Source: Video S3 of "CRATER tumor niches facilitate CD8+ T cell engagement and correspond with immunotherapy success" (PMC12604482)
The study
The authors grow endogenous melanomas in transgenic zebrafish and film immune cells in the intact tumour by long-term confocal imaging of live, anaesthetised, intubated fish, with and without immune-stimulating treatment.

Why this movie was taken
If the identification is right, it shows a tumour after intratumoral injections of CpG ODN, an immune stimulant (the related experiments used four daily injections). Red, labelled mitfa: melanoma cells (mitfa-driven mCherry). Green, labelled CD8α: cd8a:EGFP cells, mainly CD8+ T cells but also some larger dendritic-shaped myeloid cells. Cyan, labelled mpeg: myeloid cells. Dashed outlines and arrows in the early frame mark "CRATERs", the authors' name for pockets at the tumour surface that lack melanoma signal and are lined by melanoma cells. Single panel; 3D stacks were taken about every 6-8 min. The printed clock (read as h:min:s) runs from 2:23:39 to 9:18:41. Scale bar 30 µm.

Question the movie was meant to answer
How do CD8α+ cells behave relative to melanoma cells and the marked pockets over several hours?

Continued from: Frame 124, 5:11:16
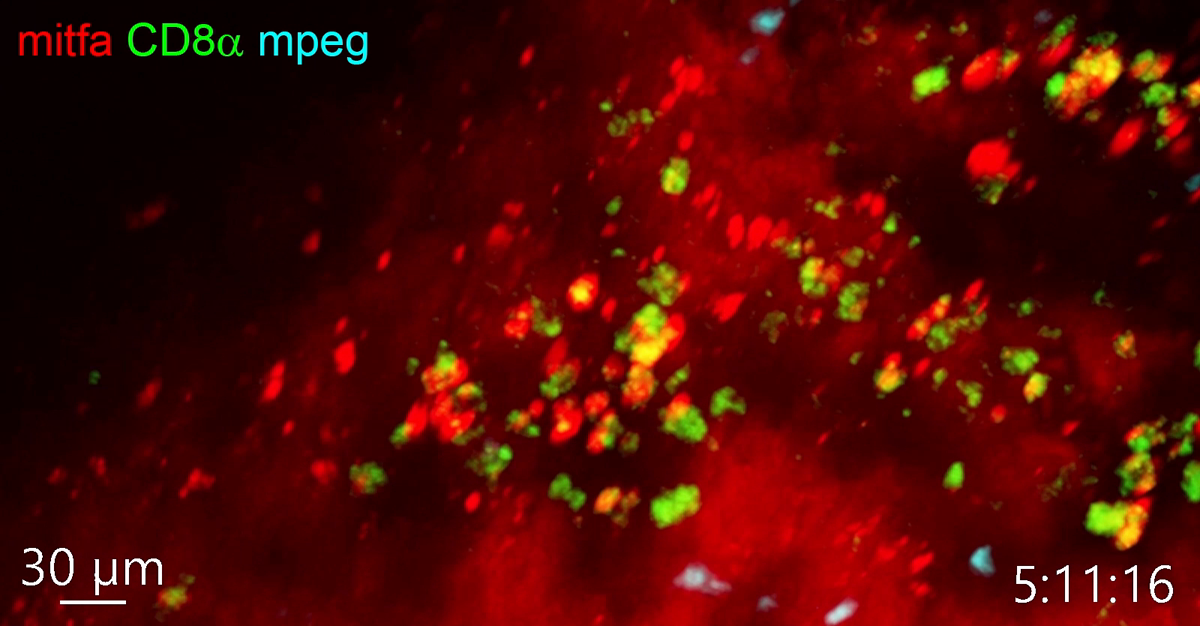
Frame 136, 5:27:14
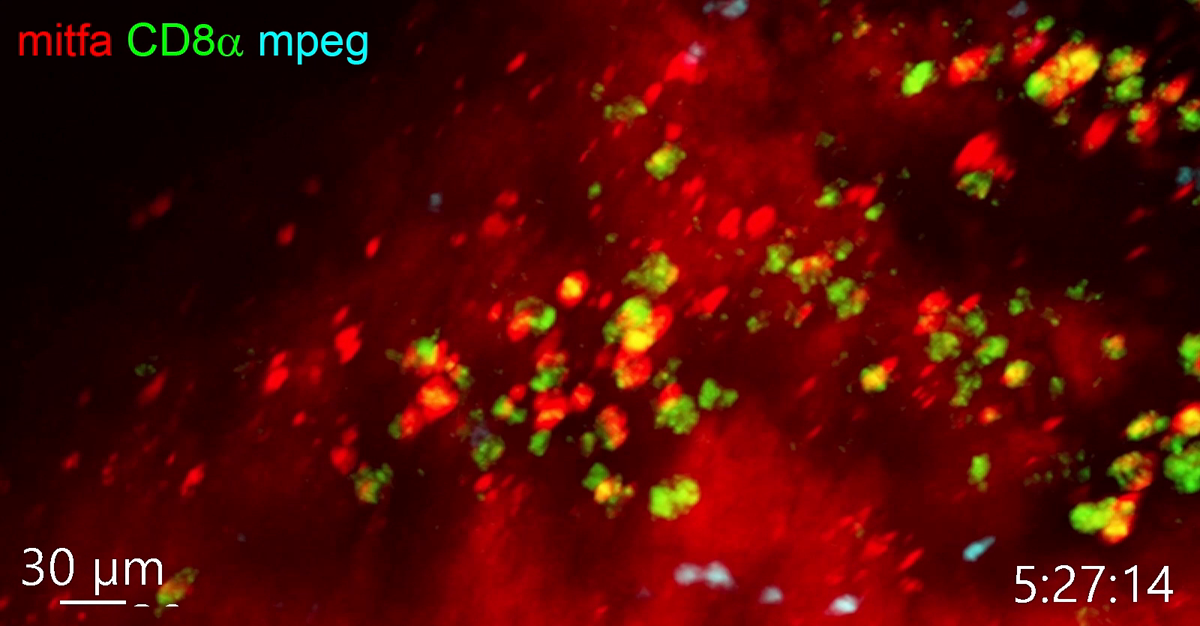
CD8α+ cells now re-engage after searching. The strip that left the small mitfa+ body rounds up against the mixed-signal body ahead by 5:19 and still overlaps it at 5:27. Release, travel and a new contact fit sequential scanning, although the partner may itself be a CD8α+ cell or a phagocyte holding tumour material. The abandoned mitfa+ body remains intact.

The CD8α+ mass beside the mpeg+ cell sheds its brighter lobe, which apparently crawls about 20 µm to the edge of nearby tumour cells, a bit over 1 µm/min. The mpeg+ cell is left partly exposed, so its contacts look temporary. Higher up, a diffuse CD8α+ cell compacts and curves around one side of a mitfa+ cell, probably tightening its contact.

Near the upper edge of the field, a small mpeg+ cell also moves about 20 µm onto a mitfa+ body, perhaps to sample it. The largest cluster keeps its mixed body and elongated tumour cell; no killing is evident.

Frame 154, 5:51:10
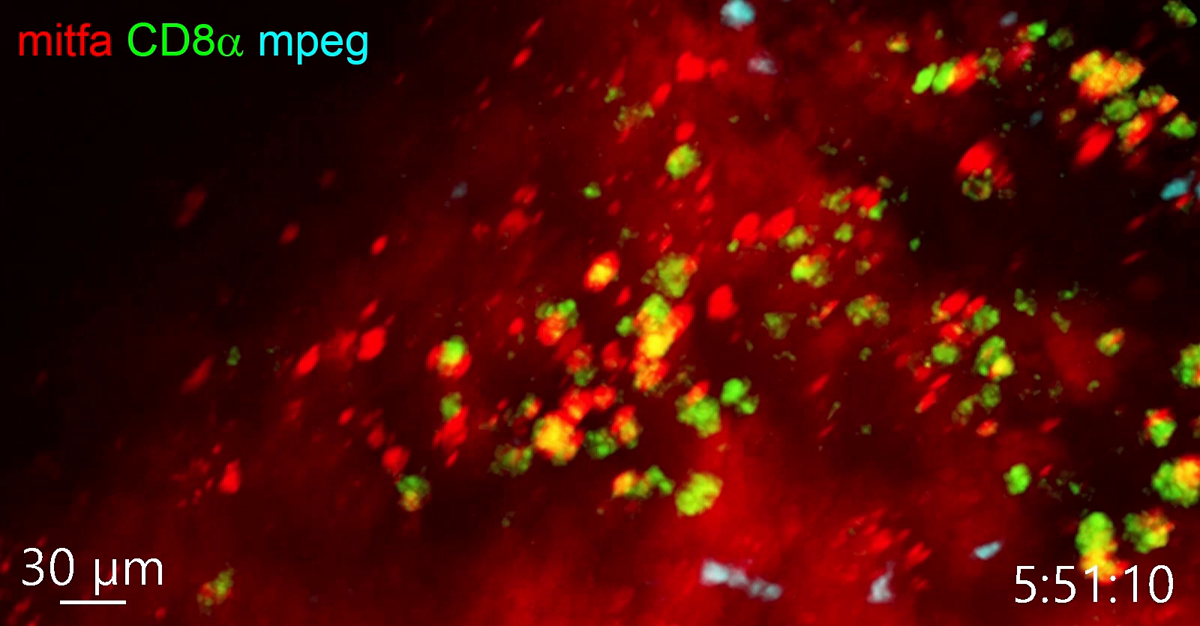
CD8α+ cells keep holding and trading contacts, but the most mobile unit now carries both CD8α and mitfa signal. A mixed body about 20 µm wide leaves its neighbours on the sparse-margin side, reaches a row of mitfa+ cells by 5:43 and lies against them at 5:51. After allowing for tissue drift of about 10 µm, it travels roughly 45 µm, near 2 µm/min. Its CD8α signal more than triples as it goes. It is probably a myeloid cell carrying tumour material or a tumour cell with T cells attached; rising into the imaged depth could also brighten it.

The CD8α+ strip stays with the mixed-signal body it reached earlier, but shifts to that body's opposite side by 5:35 and then extends away, as if crawling across it. Farther out, a bright CD8α+ cell closes a short gap onto a mitfa+ cell. The infiltrate's mpeg+ cell fades, probably leaving the imaged depth, while two mpeg+ cells below the pocket link into a chain. The largest cluster persists; no killing is evident.

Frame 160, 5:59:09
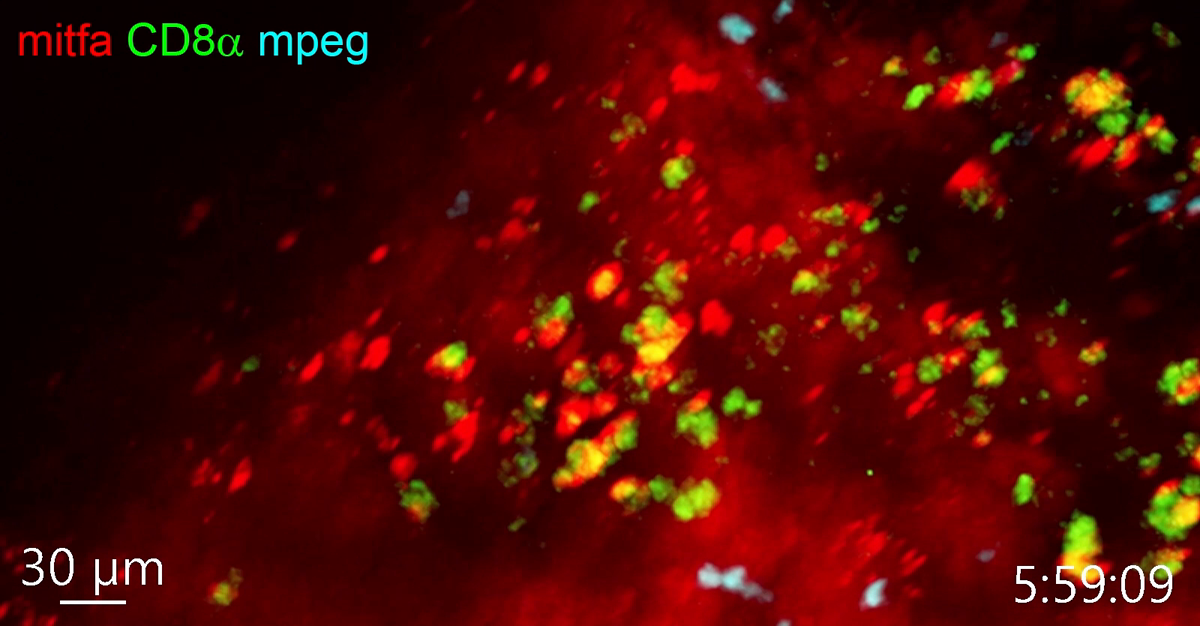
CD8α+ cells keep working over tumour cells without releasing the group as a whole. Outside the pockets, two bright CD8α+ cells lay side by side, one against a mitfa+ cell. Now that contact is open, and CD8α signal sits on the tumour cell's opposite face. The adjoining T cell may have crawled across it, roughly 20 µm at 2–2.5 µm/min, but faint CD8α signal was already on that far side, so another cell could have risen into view. The tumour cell stays intact.

The mixed CD8α/mitfa body shifts nearly another 20 µm along the row of mitfa+ cells, lengthens and meets the next mixed body. Continued travel with both signals again favours a loaded phagocyte or attached cells. Nearby, an elongated CD8α+ cell brightens beside a faint mpeg+ cell, by approaching or changing depth. The largest cluster persists, and no killing is evident.

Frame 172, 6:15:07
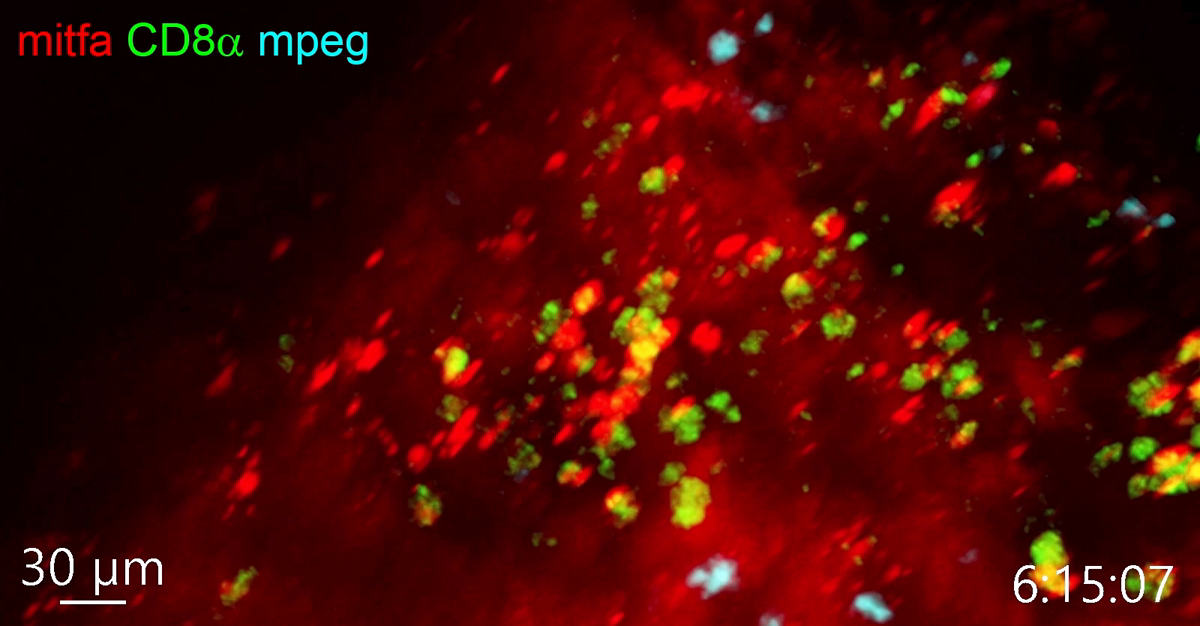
CD8α+ cells maintain contacts in the central infiltrate while a whole corner of the tumour drops out elsewhere. Beyond the neighbouring pocket, a mixed CD8α/mitfa cluster about 30 µm wide becomes ragged by 6:07, and by 6:15 it and the CD8α+ cells beside it are gone, although a nearby mitfa+ cell remains. Bright CD8α and mitfa signal in that corner both fall by about nine-tenths in 16 minutes, and the diffuse mitfa signal there halves as well. Such a shared loss points to tissue leaving the imaged depth, not to killing or dispersal.

The mobile mixed body along the row of mitfa+ cells also cannot be followed past 5:59. Mitfa+ bodies with less CD8α signal now occupy that area and link up with the largest cluster. It may have merged into the group, shed its CD8α+ partners or changed depth.

Toward the neighbouring pocket, a CD8α+ cell closes onto the face of a mitfa+ cell, probably tightening its contact. Below the infiltrate, the mpeg+ chain draws into one compact mass, so that linkage was brief.

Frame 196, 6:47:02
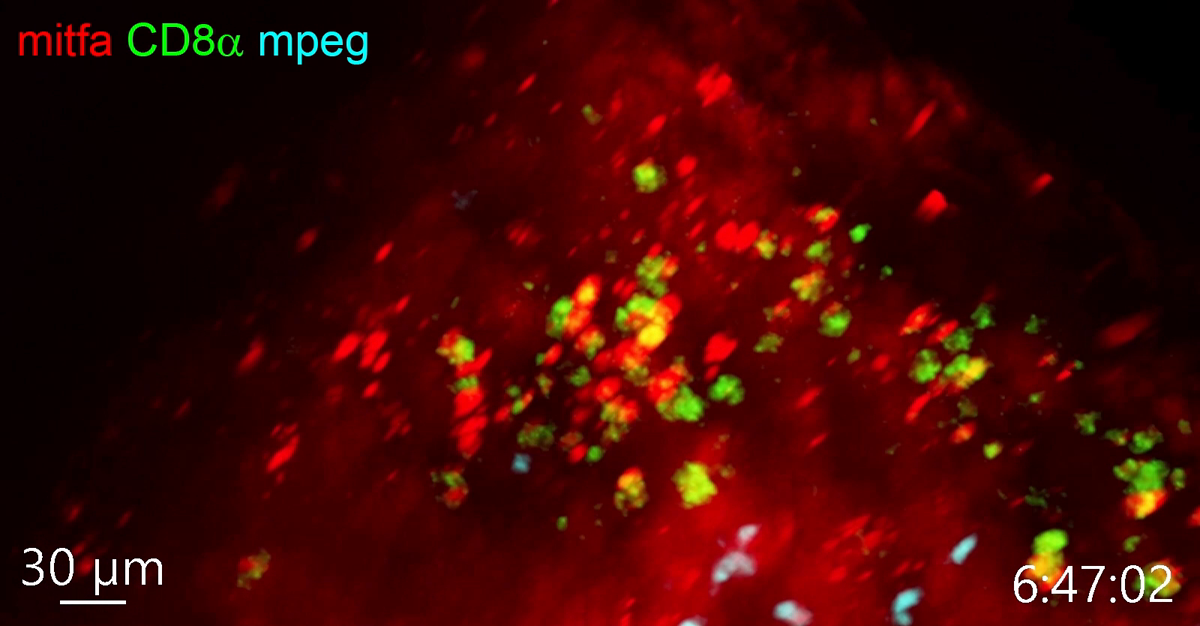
CD8α+ cells keep their core contacts, while one lets go of its target without a visible kill. On the side away from the sparse margin, a CD8α+ cell overlapping a small mitfa+ cell separates from it by 6:23, then edges away to about 15 µm by 6:47. The tumour cell stays intact. Nearby, a CD8α+ group holds its mixed body throughout, and the largest central cluster also persists.

Farther out, a cluster of CD8α+ cells around mitfa+ signal, about 30 µm wide, looks cohesive until 6:31 and is gone by 6:39. Over the interval, neighbouring mpeg+, CD8α+ and mitfa+ cells also fade from that outer side. A loss shared by three cell types points to tissue tilting out of the imaged depth, rather than killing, and strengthens that reading of the earlier disappearance.

Within the infiltrate, a branched mpeg+ cell becomes visible at 6:31 and rounds up by 6:39, so myeloid cells still visit there.

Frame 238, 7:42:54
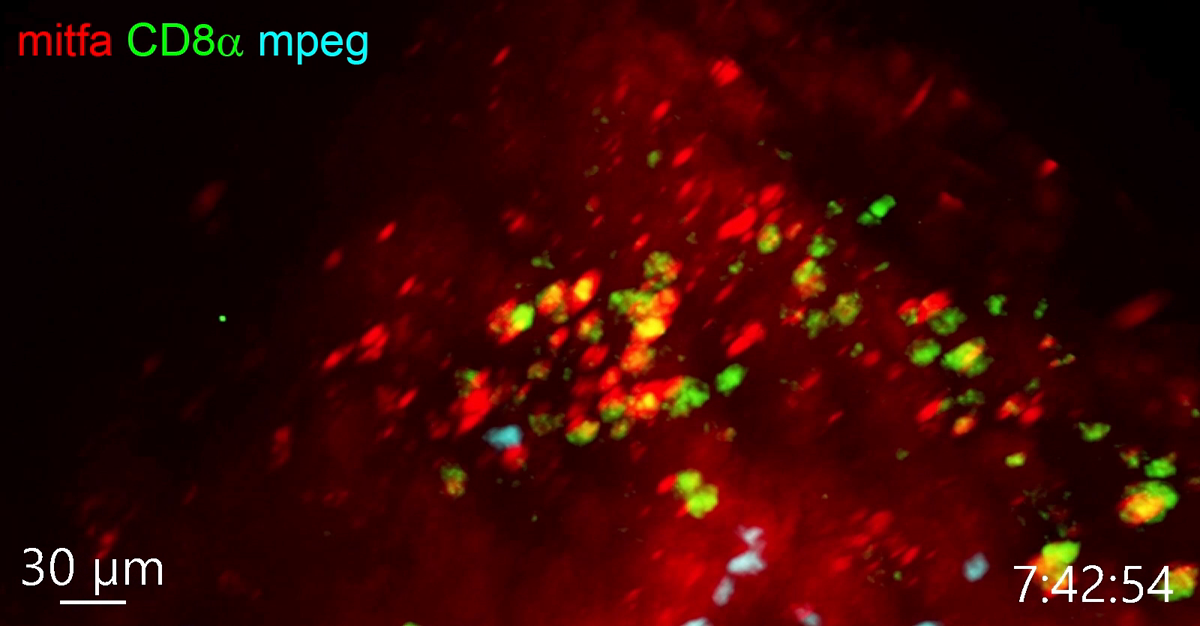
CD8α+ cells form new contacts while the tumour cells they touch stay intact. Below the central infiltrate, a mixed CD8α/mitfa body crosses a gap of about 12 µm to a large CD8α+ mass and meets it by 7:03, moving mostly after 6:55 at nearly 2 µm/min. By 7:10 the body can no longer be seen separately. The mass then turns two-lobed. Merging into a group, slipping underneath or uptake could all explain this. A separate mitfa+ body appears close by at 7:34 and lies at the mass's edge by 7:42, so the mitfa signal there need not come from the lost body.

Beside the row of mitfa+ cells, a CD8α+ cell and its mitfa+ partner appear to leave together after 7:26, moving about 25 µm toward another mixed cluster while the row hardly shifts. Such paired travel again suggests firm attachment or cargo in a phagocyte.

Nearby, a visiting mpeg+ cell presses against a mitfa+ body by about 7:18 and broadens over its edge by 7:42, probably sampling it; no engulfment is visible. The largest cluster persists. Diffuse mitfa signal in the infiltrate drops by about a sixth, probably through bleaching or depth rather than tumour clearance.

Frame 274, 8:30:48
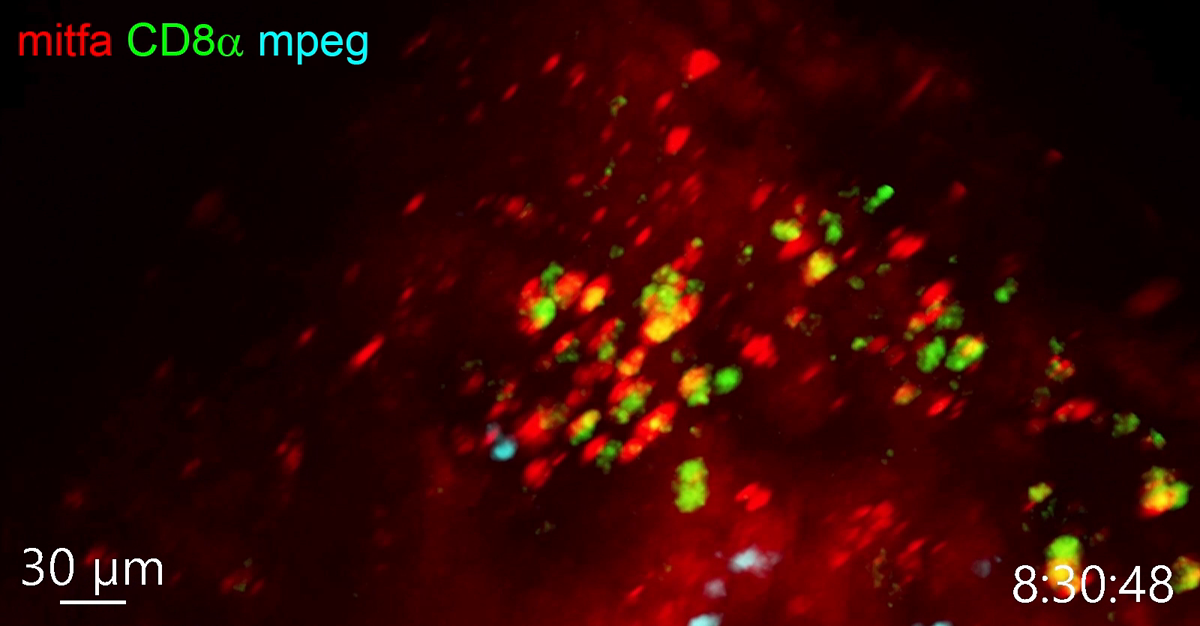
CD8α+ cells regroup around tumour cells as one row of partners comes apart. Below the largest cluster, the mitfa+ row breaks between 7:50 and 7:58 into separate bodies, several still carrying CD8α signal. One mixed pair stays together and comes to touch the bright CD8α+ cell beside it, so loosening the row does not end its contacts, and the bodies remain visible.

Toward the neighbouring pocket, tumour cells do much of the moving. One mitfa+ cell shifts about 25 µm, meets a CD8α+ cell by about 8:06 and stays against it. Another appears to pass by: between 7:58 and 8:30 it travels about 50 µm, near 1.5 µm/min, touches a bright, elongated CD8α+ cell at 8:14, has left it by 8:22 and is still intact. Neighbouring cells hardly shift, so this looks like migration, and an encounter can be brief because the tumour cell leaves.

The two-lobed CD8α+ mass loses its mitfa+ edge by 7:58, then compacts. Departure, uptake or a change in depth could explain this. The mpeg+ cell stretches, fades and rounds up, while the mitfa+ body below it stays intact, supporting sampling without engulfment. A mitfa+ cell without evident CD8α+ contact becomes two-lobed, then compact, so shape change alone is not evidence of killing.

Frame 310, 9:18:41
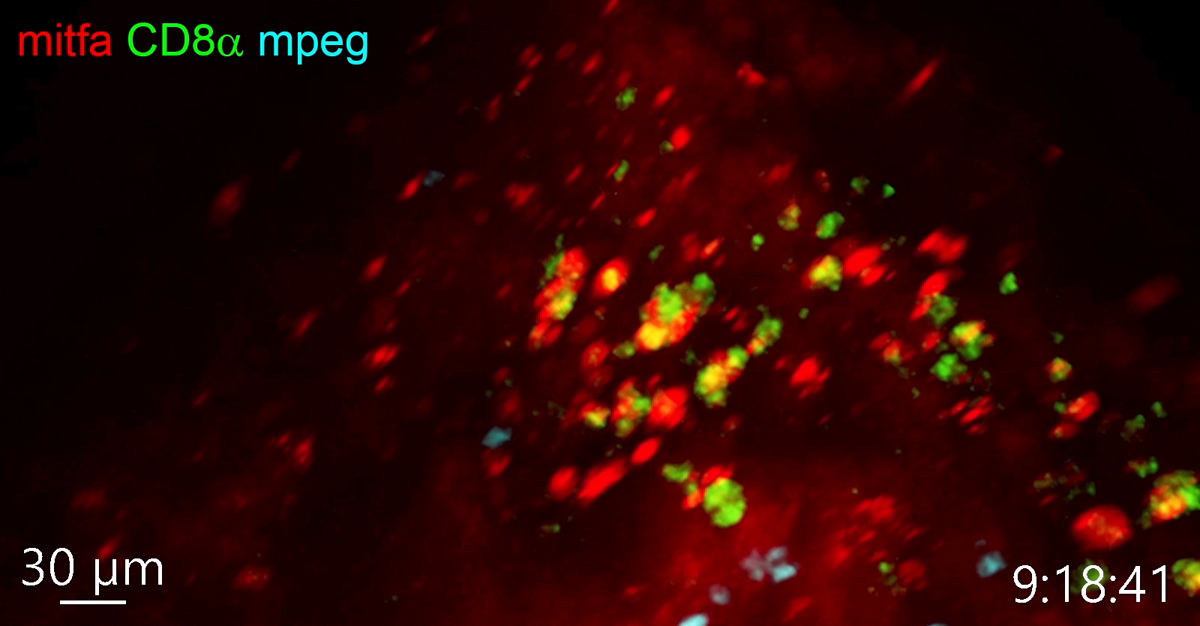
CD8α+ cells go on gathering partners to the end of the movie, and the large CD8α+ mass below the infiltrate, isolated at 8:30, regains tumour contacts. One small mitfa+ body leaves the broken row and reaches it by 8:54; another closes in from the opposite side by 9:10. A CD8α+ cell from the row follows, about 20 µm beyond local drift. Opposing approaches argue against drift alone, and suggest tumour cells crawling, being pulled in, or being carried by phagocytes.

Nearer the neighbouring pocket, a small mitfa+ body gains a CD8α+ partner by 9:02, and the pair travels about 20 µm to a mixed cluster by 9:18, against the motion of a nearby tumour cell.

Toward the outer edge, a CD8α+ mass fades as a large mitfa+ cell appears within 16 minutes, too fast for growth and probably a depth change. Diffuse mitfa signal in the infiltrate is now about half its starting level. Its decline is gradual and reaches areas with few CD8α+ cells, so it reads as bleaching or depth, not tumour clearance. The largest cluster persists: CD8α+ cells combine lasting and brief contacts, without demonstrable killing here.

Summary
In this melanoma, CD8α+ cells work as a locally retained but mobile population: groups hold their place while members crawl between tumour cells, probably scanning for antigen. At 2:23 they are concentrated in the central CRATER, about three times denser than in the tumour outside the outlines. A three-part CD8α/mitfa cluster there stays together for about 40 minutes, then partly loosens by 3:11. From 3:51 a larger central cluster remains recognisable to 9:18, although its members cannot all be followed. One unit, a CD8α core inside a mitfa+ rim, keeps its form through all seven hours.

Other contacts are brief. CD8α+ cells press on a small mitfa+ body from 4:07 to 4:31, part from it by 4:39 and reach a mixed-signal body by 5:19. Mixed bodies also travel, one about 45 µm between 5:27 and 5:51. Tumour cells move too: one passes a CD8α+ cell around 8:14. Mpeg+ cells visit, touch CD8α+ and mitfa+ cells, and leave. An outer corner fills with CD8α+ and mitfa+ cells from 4:23 and empties by 6:39, as tissue enters and leaves the imaged depth. From 7:50 a mitfa+ row breaks up, and CD8α+ cells regroup around tumour cells through 9:18.

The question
The movie answers the question partly. CD8α+ cells concentrate in one marked pocket, not in all: the neighbouring pocket is no denser than the tumour around it, and the small pockets at the sparse margin are nearly empty (2:23:39). If the central outline is carried along with the tissue, CD8α signal stays two to three times denser inside it to 9:18, but the tissue deforms, so this is approximate. Lasting contacts (3:51:27, 5:11:16, 6:15:07, 9:18:41) coexist with release and re-engagement (4:07–5:27). Speeds of 1–2 µm/min are minimum values, because images come 8 minutes apart.

Killing is not demonstrated. Several contacted mitfa+ cells remain intact, and disappearances could be changes in depth. Diffuse mitfa signal in the infiltrate halves over the movie, gradually and also where CD8α+ cells are few, so it cannot be read as tumour clearance. CD8α alone does not separate T cells from myeloid cells; another movie of this study shows comparable CD8α+ clusters that also carry lck, which supports T cells there. Without a matched untreated tumour or pre-injection frames, nothing here can be attributed to CpG ODN.

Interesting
1. CD8α and mitfa signals travel together (2:55–3:19, 5:27–5:51, 9:02–9:18). CD8α+ cells may be attached to moving tumour cells, phagocytes may carry tumour material, or one cell may give signal in both channels, for instance by autofluorescence. Co-movement is fairly certain; its cause is not. High-resolution 3D imaging with membrane, T-cell and phagosome markers would separate these.

2. CD8α+ cells repeatedly gather at and leave one mpeg+ cell (3:51–5:27). This could be a myeloid site for antigen presentation or survival signals. Repeated proximity is moderately certain; signalling is a guess. A calcium reporter in CD8α+ cells, combined with mpeg+ cell depletion, would test it.

3. A small mitfa+ body stays intact after release (4:39–5:27), and another from 6:23 to 6:47. This follow-up is short. In mouse melanoma most single contacts spare the target and death usually follows several hits; in a related cell assay it came 1.8 ± 1.5 h after first binding [PMC8410835]. These cells may therefore be damaged but not yet dead, or may lack recognised antigen. Tracking contacts with calcium and caspase reporters in tumour cells for several hours, and altering antigen presentation, would distinguish these.

